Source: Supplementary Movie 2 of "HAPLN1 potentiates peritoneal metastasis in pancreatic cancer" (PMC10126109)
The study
HAPLN1 crosslinks hyaluronan to proteoglycans in the extracellular matrix. The authors overexpress it by lentivirus in KPC cells, a mouse pancreatic ductal adenocarcinoma line (Kras G12D; Trp53 R172H; Elas-CreER) with very low HAPLN1 of its own, and test what it does to cell behaviour in culture and in mice.

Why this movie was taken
It is one half of a scratch assay pair. This file shows the overexpressing cells (label in frame: KPC-HAPLN1); Supplementary Movie 1 shows the KPC cells for comparison. Cells were grown to confluence and starved, a scratch was made with a small pipette tip, and imaging began immediately at 37 °C and 5% CO2. Single panel, transmitted light; no fluorescent marker is described and the pink-grey tint is not a reporter. Pictures were taken every 30 min; the legend says 16 h, the methods 15 h. No clock or scale bar is visible in the frames supplied; some frames in the file are repeats.

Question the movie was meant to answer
How do KPC-HAPLN1 cells at the edges of a scratch behave over time, and what happens to the cell-free gap?

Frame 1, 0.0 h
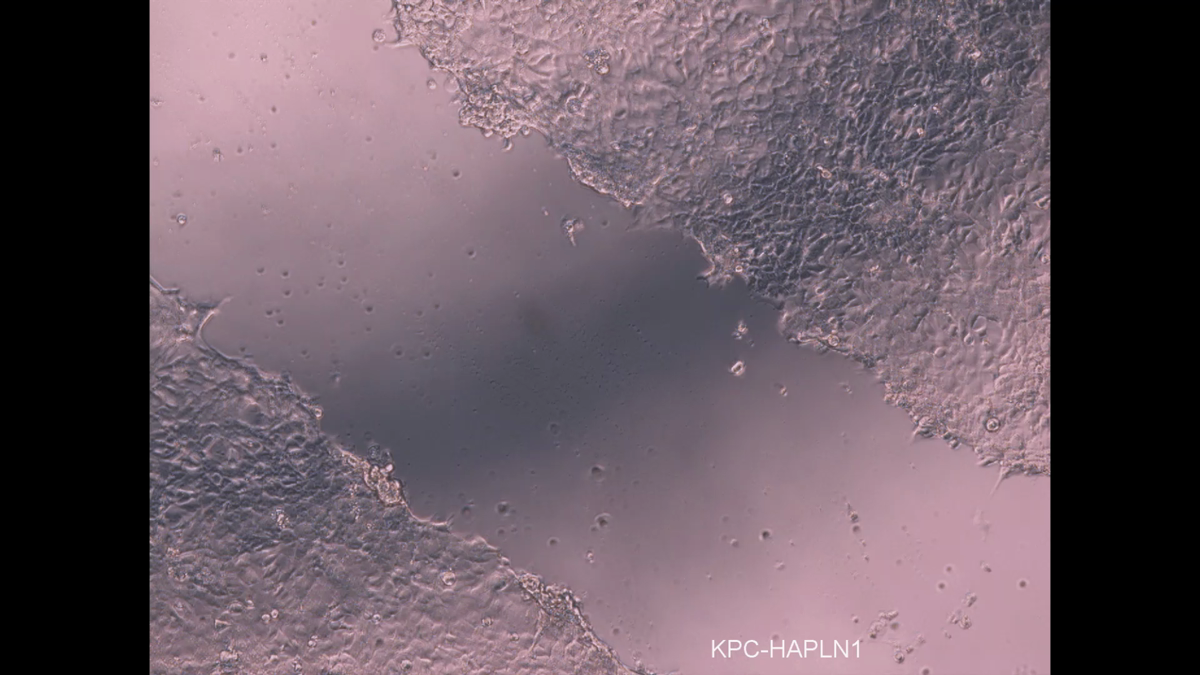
These KPC pancreatic carcinoma cells, driven by mutant Kras and p53, now make HAPLN1, a secreted protein that links hyaluronan to proteoglycans and so could alter the pericellular matrix the cells sit in and signal from, for example through the hyaluronan receptor CD44. Scratching a confluent sheet removes neighbours and contact cues along two edges. In other epithelial and carcinoma cultures, edge cells then polarise, push out Rac- and actin-driven lamellipodia, form new integrin adhesions and pull on followers through whatever cell-cell junctions they keep, or break away singly if those junctions are weak. Starvation should limit division, so closure would mostly report spreading and migration. Whether HAPLN1 changes this can only be judged against the parental movie.

At this moment the system is freshly wounded and has hardly responded. Both sheets are confluent, with tightly packed cells behind the margins. The gap holds scattered rounded cells, fragments and debris, plus one faint, flat body ahead of the far end of the upper sheet, in line with a thin strand from the margin; it is probably a cell the tip pulled loose but left attached. The edges are ragged, with heaped, refractile clumps where the tip probably tore and folded the sheet. Broad lamellipodia are not evident; the few thin strands reaching from the margins, including a curved one on the lower sheet, could be stretched or torn cell remnants rather than new protrusions.

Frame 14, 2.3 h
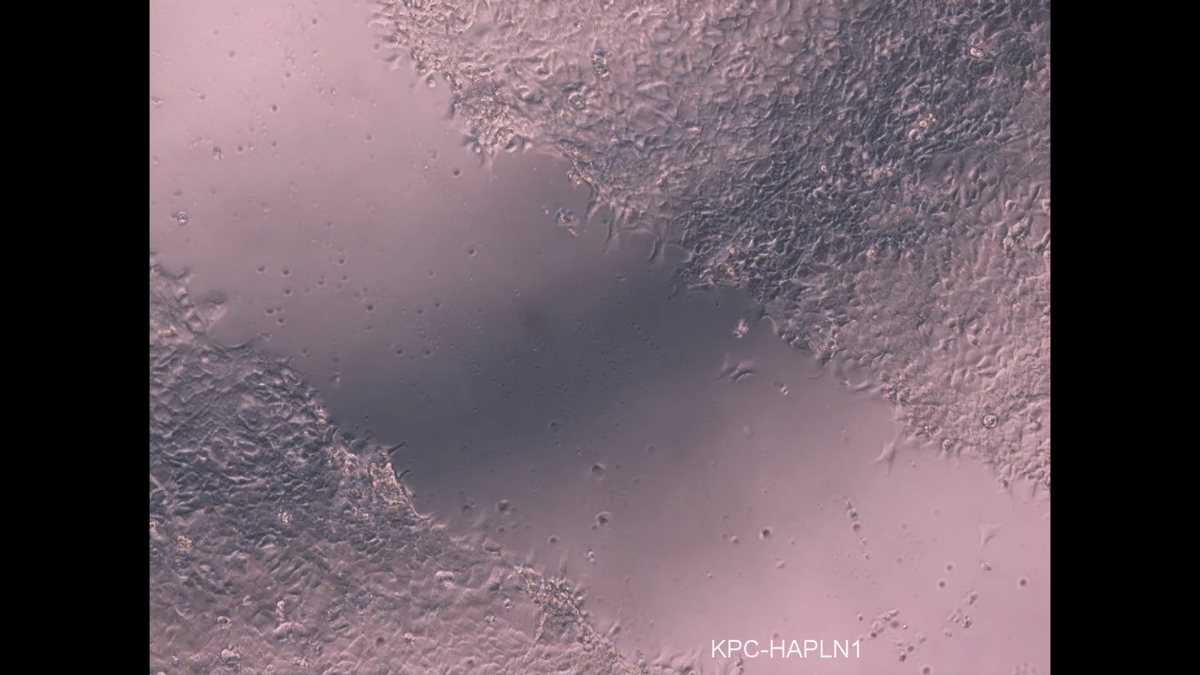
The edge cells have left their passive, torn state and begun protruding, but the sheets have barely advanced; the cell-free area is only about a tenth smaller. The upper margin, smooth in places after the scratch, now carries pointed, separate extensions into the gap, and one elongated cell on its far stretch reaches well beyond its neighbours. The lower margin has fewer spikes, and its curved strand is giving way to spreading cells. The heaped rims are looser, probably because folded cells are re-adhering and flattening.

A round, refractile body in the gap also becomes active. By 0.9 h two elongated bodies lie side by side in its place, and they then spread together as a star with several processes. A rounded cell that gives two neighbours is probably one finishing division, though a tight pair re-adhering after the scratch would look similar at this image spacing. Either way the cells are alive and the bare surface supports adhesion, probably through integrin contacts and actin-driven protrusion. The flat cell ahead of the far upper margin also sharpens into a star shape. A nearby refractile clump stays rounded and may be dead or poorly attached.

The separate, spindly protrusions suggest loosely coupled, mesenchymal-like leaders rather than a taut epithelial front. HAPLN1–hyaluronan–CD44 signalling could favour this, but this movie cannot show it.

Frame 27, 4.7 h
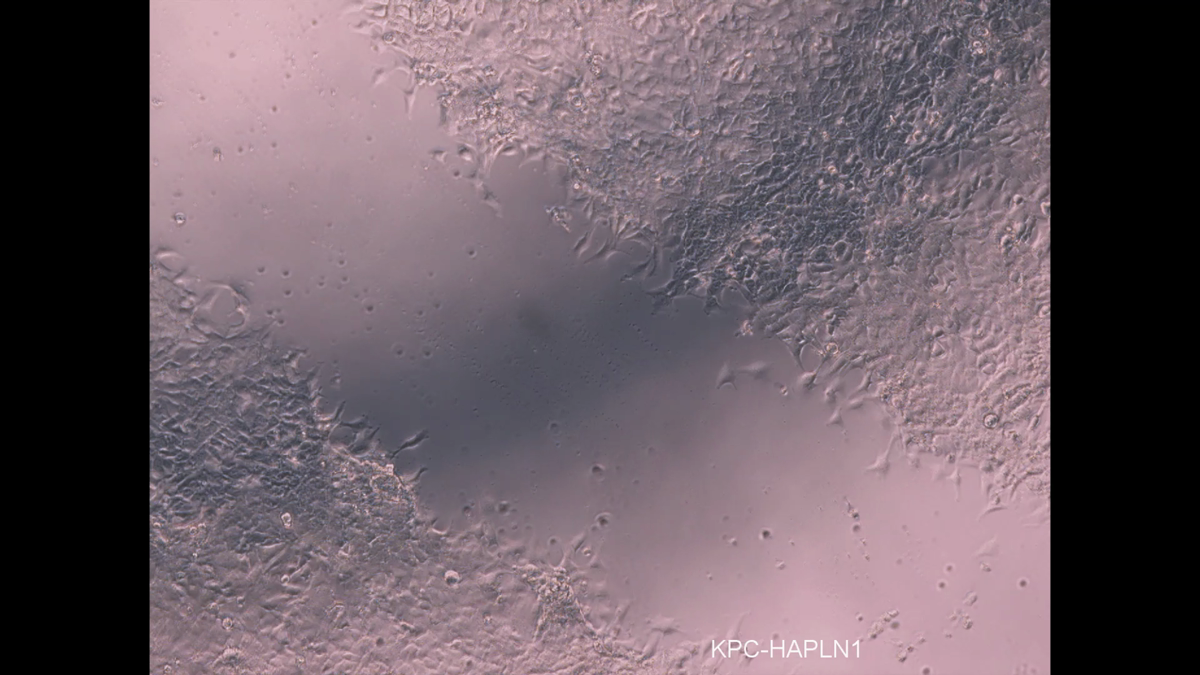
The sheets have moved from probing to invading the gap, though advance is only about one to two cell lengths and the wound remains wide open, with roughly four fifths of the starting cell-free area left. Elongated cells now reach forward along both margins, most clearly from about 3.8 h, and the lower edge has caught up as its refractile heap flattens and feeds cells outward.

Small openings appear behind some leaders, notably on the right of the upper margin and at the far left of the lower one. There the front cells pull ahead faster than followers fill in, staying joined by thin bridges, which strengthens the case for weak or remodelling cell-cell junctions. Some leaders at the upper left look nearly detached.

The two cells from the rounded body now move apart, one fan-like and one elongated, joined by a thin bridge. The bridge would fit daughters of a recent division, or simply a stretched contact. They shift little as a pair, but the lone flat cell ahead of the far upper margin has moved about one compact-cell diameter away from that sheet since the start. Isolated cells can therefore travel without touching neighbours, only slowly. Contact inhibition of locomotion from crowded neighbours could still favour outward movement at the edges, but that is a guess. Any HAPLN1 contribution remains untested here.

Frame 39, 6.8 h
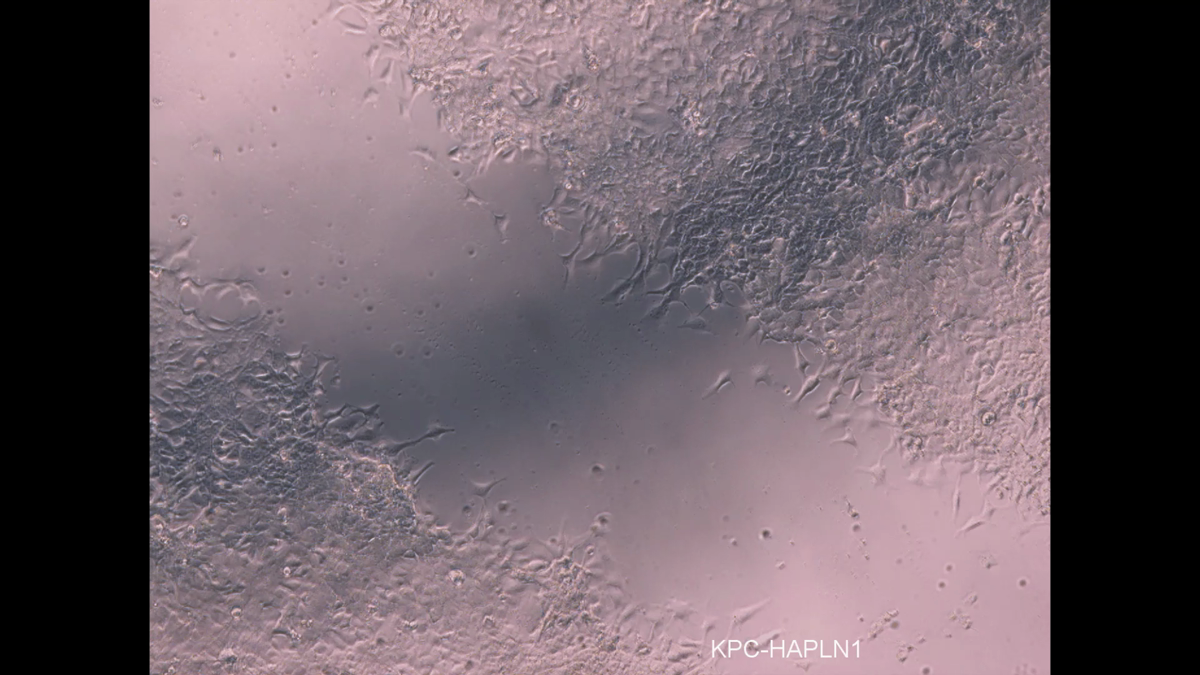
The front is advancing as loose strands and nearly separate cells rather than a closed sheet. Along the middle of the upper margin, long spindle-shaped cells have moved a little over one compact-cell diameter into the gap, opening rounded windows behind them, most obvious from about 6.1 h. The cells bordering these windows are drawn into thin, curved bridges, which suggests that actomyosin tension passes through the few junctions that remain. The older window at the left of the lower margin also persists, so followers are not yet filling in.

Further left on the upper margin, two leaders now stand clear of the sheet. A thin thread still runs between them, so broad contact is lost while a tether, perhaps a retraction fibre, remains. The lower margin sends out a longer process and newly extended cells, while its heaped clumps keep flattening.

The pair that came from the rounded body is now two clearly separate cells, their former bridge thinned to a faint line. They reshape and shift little over this interval. The gap remains wide, with about three quarters of its starting area still free of cells.

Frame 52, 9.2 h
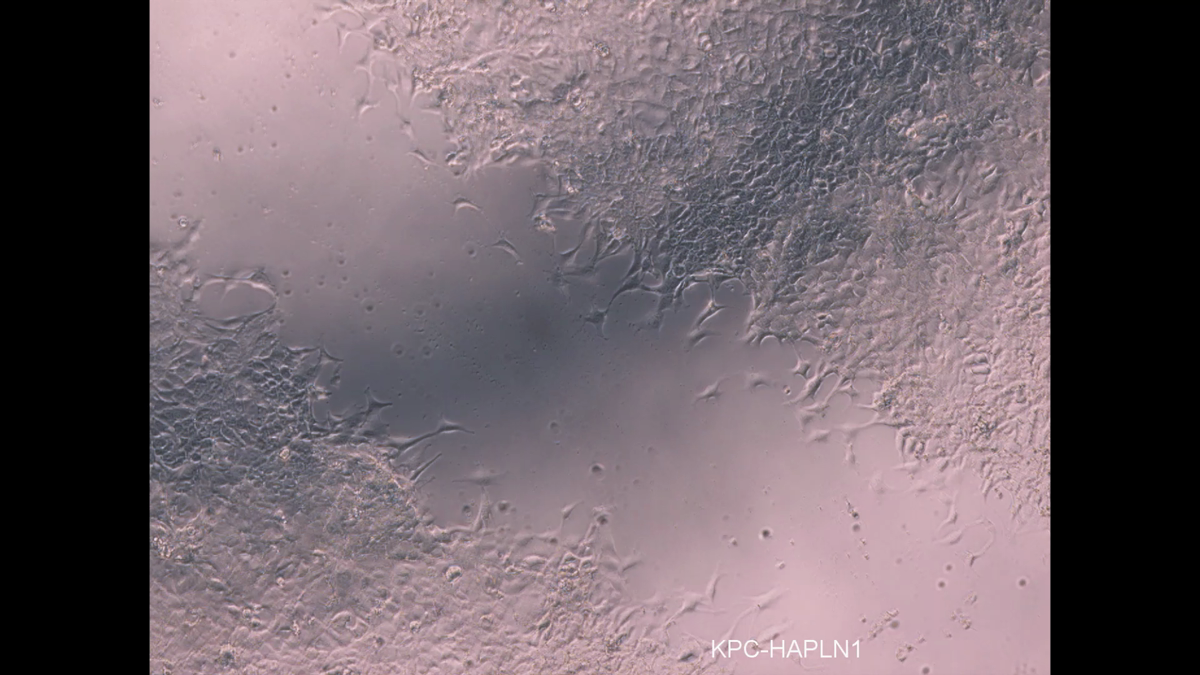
The strands keep pulling forward faster than the sheets behind them can fill. From mid-upper margin, the foremost leader moves about one compact-cell diameter into the gap yet stays tied to its neighbours by a long, thinning bridge, and a new open window spreads beside it. The earlier left-hand window on the lower margin has also widened as its gap-facing rim moves forward. Probably leader traction is stretching the remaining cell-cell links, with too few followers arriving to fill the space.

The two cells that left the sheet further left continue into the gap, the front one by most of a compact-cell diameter and the rear one less, with a faint thread still visible between them. Losing broad contact with the sheet does not stop migration. The pair of isolated cells near the upper front now drifts slowly toward mid-gap too: one stretches a thin, curved process back toward the other, most clearly from about 8.4 h, while its body shifts less than one elongated cell's length.

The lower margin answers with fresh pointed protrusions, and its longest leader advances modestly. Opposing tips are closer at mid-gap, but the wound remains open. Any HAPLN1 contribution still needs the parental comparison.

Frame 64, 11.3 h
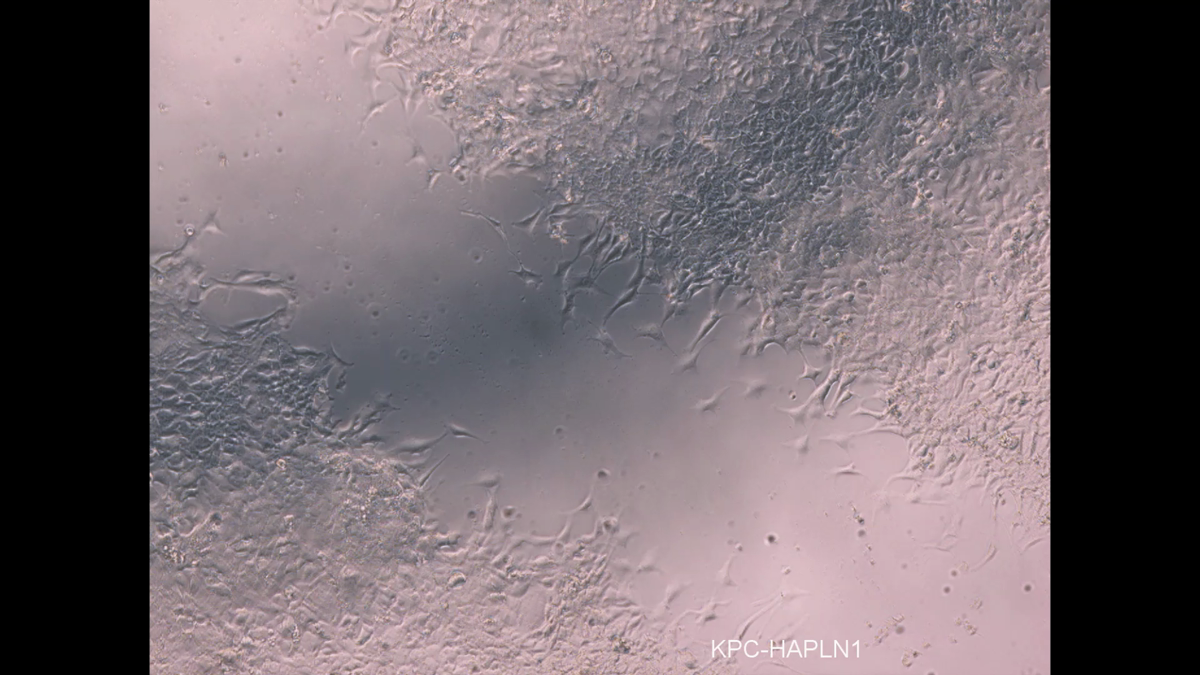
The strands at the middle of the upper margin are losing their sideways ties and becoming a loose brush of invading cells. Between about 9.9 and 10.6 h the bridge that linked two neighbouring strands parts, leaving a thin stub beside a brightly refractile rounded cell, so a closed window becomes an open bay. Several long spindle cells now lie roughly parallel, pointing into the gap. Head-to-tail contact survives: the foremost leader still meets the tip of the spindle behind it. Probably tension broke or remodelled the lateral junctions and let cells align with their own traction. The leader itself gains less than one compact-cell diameter, and more cells have joined behind, so the earlier shortage of followers is easing here.

Detachment also spreads to the right, where a small star-shaped cell now sits apart in the gap. The two earlier escapees move on by up to about a compact-cell diameter, and the rear one lengthens until a clear thin process reaches the front one by about 10.7 h, so they form a chain well away from the sheet. The isolated pair moves little, the thin process between them shortened, so probing is reversible.

The lower margin extends some long processes, but its longest leader barely progresses. Its left window persists at about the same size, much of its apparent shift being field drift. The wound remains wide open.

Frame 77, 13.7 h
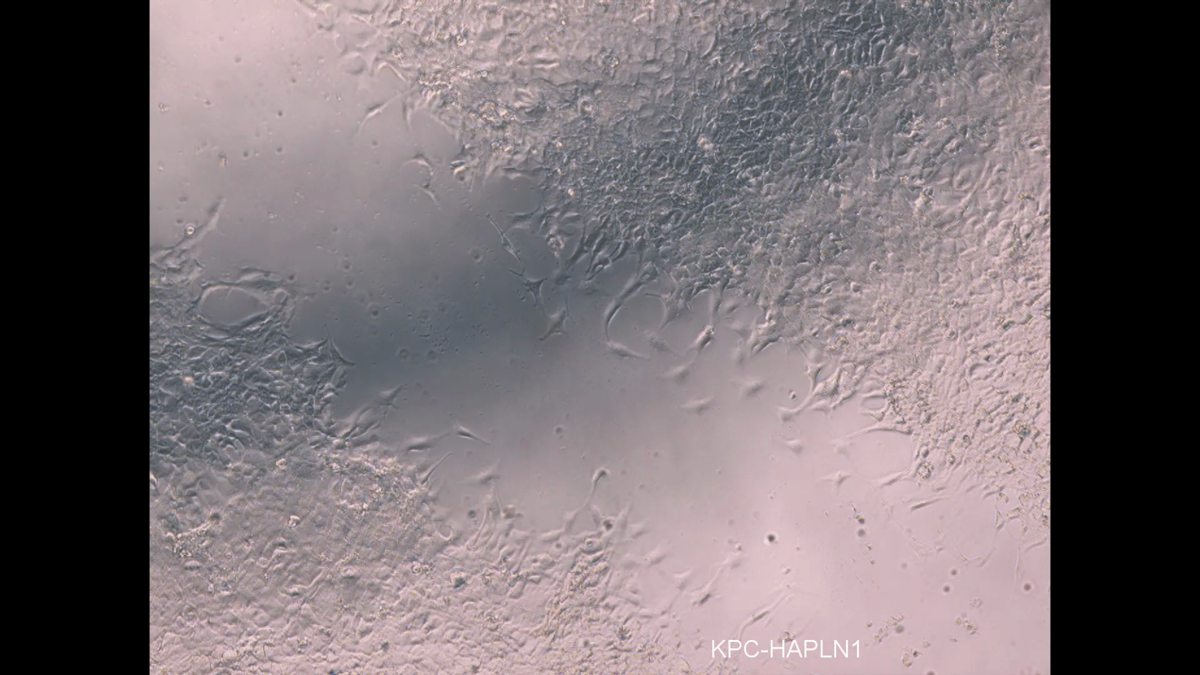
Forward invasion is stalling at its tips while cells go on separating from the front. The cell-free area has shrunk by only a few hundredths of its starting value since 11.3 h. The foremost mid-upper leader no longer gains ground into the gap but slides along it, parallel to the margin, by about one compact-cell diameter. The spindle behind keeps hold of it and bends into a long arc around an open bay, so this head-to-tail contact outlasts the sideways bridges and is probably under tension.

Further left, a star-shaped cell now stands ahead of the strands with no clear link to them, and the chain of two earlier escapees points toward it, perhaps touching by thin processes. Further left again, a small leader pulls clear of its refractile clump.

At the left of the lower margin, the old window narrows as cells thicken its gap-facing end, an early sign of followers filling in. A nearby star-shaped cell becomes elongated toward the gap. Elsewhere the lower front mostly reshapes, and the isolated pair barely travels. Late slowing could reflect falling crowding pressure or starvation, but the gap is still far from closed, with about two thirds of its area left.

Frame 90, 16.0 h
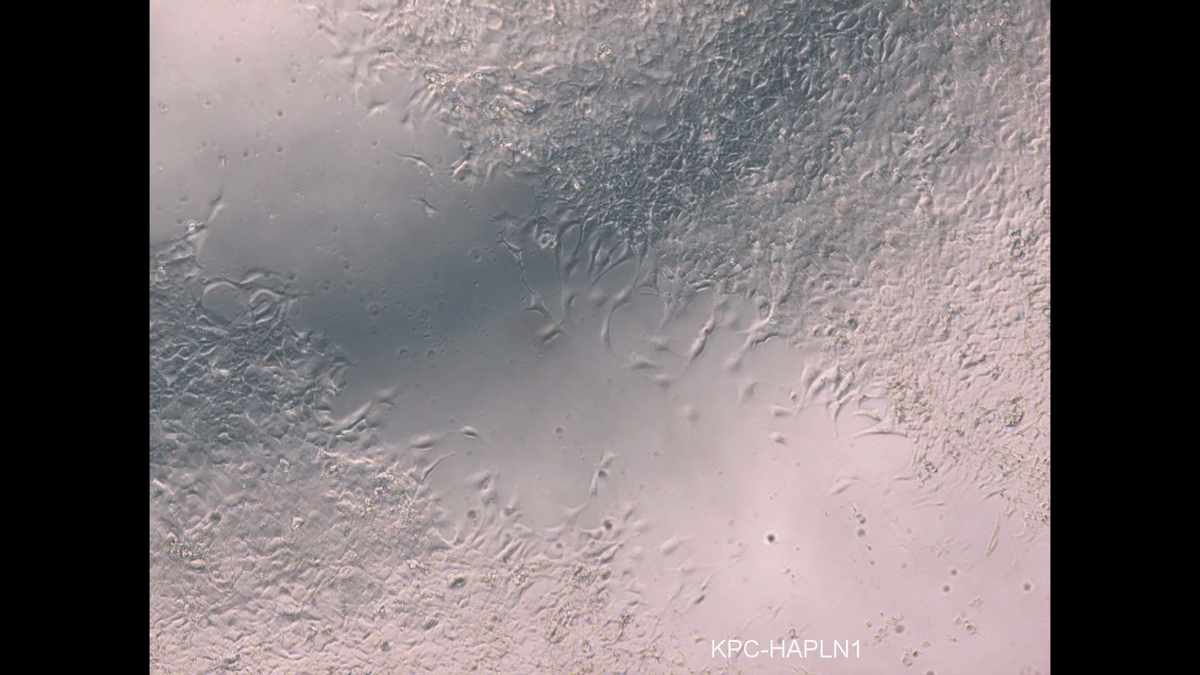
The system ends in local rearrangement rather than wholesale closure; the cell-free area, about two thirds of its starting value, hardly changes in this interval. At the left of the lower margin, followers now fill much of the old window: from about 14.4 h, cells at its gap-facing end bulge inward, and by 16 h they have shrunk the main opening and enclosed a smaller loop beside it. Cells thus also move sideways into inner space, not only forward.

At mid-upper margin, the chain of escapees reaches the star-shaped cell ahead of the strands, and by 15 to 16 h long spindle cells from the sheet meet it near its tip, though that tip barely advances. The chain therefore appears to regain contact with the sheet; tension probably stretches it. The neighbouring leader again slides along the gap rather than into it. Further left, two adjacent cells part and the lower moves about half its own length into the gap, while a nearby spindle draws back toward the margin. More spindle cells extend on the right; the lower leaders gain little, and the isolated cells edge slightly further toward mid-gap.

The wound stays wide open. These cells invade as loose strands and near-single cells. In the companion movie of parental cells the gap hardly narrows over the same time, which fits HAPLN1 favouring this invasion, but one field of each cannot prove it.

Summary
Scratching the confluent sheet gave KPC-HAPLN1 cells free surface on one side and crowded neighbours behind. At 0 h the margins were torn and heaped, with few convincing protrusions. By 2.3 h edge cells had extended separate pointed processes, and a rounded body in the gap had given two spreading cells, probably by division, so the surface supported adhesion. By 4.7 h elongated leaders were entering the gap. From 6.8 to 9.2 h leaders outran followers, opening rounded windows bordered by thin bridges, and some cells left the sheet, two of them still joined by a thread.

Around 10 h sideways bridges at the mid-upper front parted, leaving roughly parallel spindle cells that kept head-to-tail contact. By 13.7 h forward gain had stalled and the foremost leader slid along the gap instead. By 16 h a chain of escapees met spindle cells from the sheet, and cells had partly filled the lower-left window. Actin-driven protrusion, adhesion, traction and breakable contacts probably explain this advance. None of these was measured.

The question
The edge cells become elongated, invade as strands and near-single cells, and narrow the gap without closing it. The cell-free area falls to about 0.8 of its start by 4.7 h, 0.7 by 9.2 h and two thirds by 16 h (about 0.6 to 0.7 depending on where the edge is drawn), so most of the gain comes in the first 9 h. The nearest opposing mid-gap tips end about a third of the starting width apart. Compare 0 h, 4.7 h and 16.0 h for narrowing, and 9.2 h and 11.3 h for how cells move.

In the parental movie, measured the same way, the gap stays at about 99% of its start: those edges push out some spikes and in places draw back into smooth arcs. The pair therefore fits HAPLN1 promoting migration, as added HAPLN1 restored migration of gastric cancer cells lost when fibroblast HAPLN1 was knocked down (PMC8882084). It is one field each, however, the parental sheet was already full of holes on one side, and overexpression alone does not reveal the mechanism; replicates are needed. Each file holds only 22 different pictures, about 45 min apart if the 16 h is right, or about 10.5 h in all if every 30 min picture is shown, so speeds are uncertain and short divisions could be missed.

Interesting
First, windows open behind leaders, persist for hours, and one partly fills. This could mean that leader traction exceeds follower supply while some junctions hold. I am confident of the windows, less of the cause. Traction-force microscopy, labelled cadherins and mild myosin inhibition would test it.

Second, contacts differ in how long they last: sideways bridges break, one leader-follower contact survives for hours, and escapees keep or regain thin links and end in a chain. This suggests tethered, partly reversible separation rather than a one-way switch to single-cell migration. In another carcinoma wound assay, loosely connected cells passed polarity from leaders to followers through protrusions (PMC7912252). Confidence is moderate, because thin processes may be missed in transmitted light. Membrane and junction reporters, imaged every few minutes, would settle it; hyaluronidase or CD44 blockade in both lines would test a matrix role.

Third, isolated cells are slower than early leaders but not stationary. From 4.7 to 9.2 h one of the pair moved into the gap less than half as far as the foremost mid-upper leader, yet from 6.8 to 16 h it moved at least as far; its partner moved much less, and a third lone cell also left its sheet early. Crowding may speed the early front, but it is not required for movement. Confidence is low with three cells. Tracking many sparsely plated cells and cells at margins of different density, in both lines, would test this.

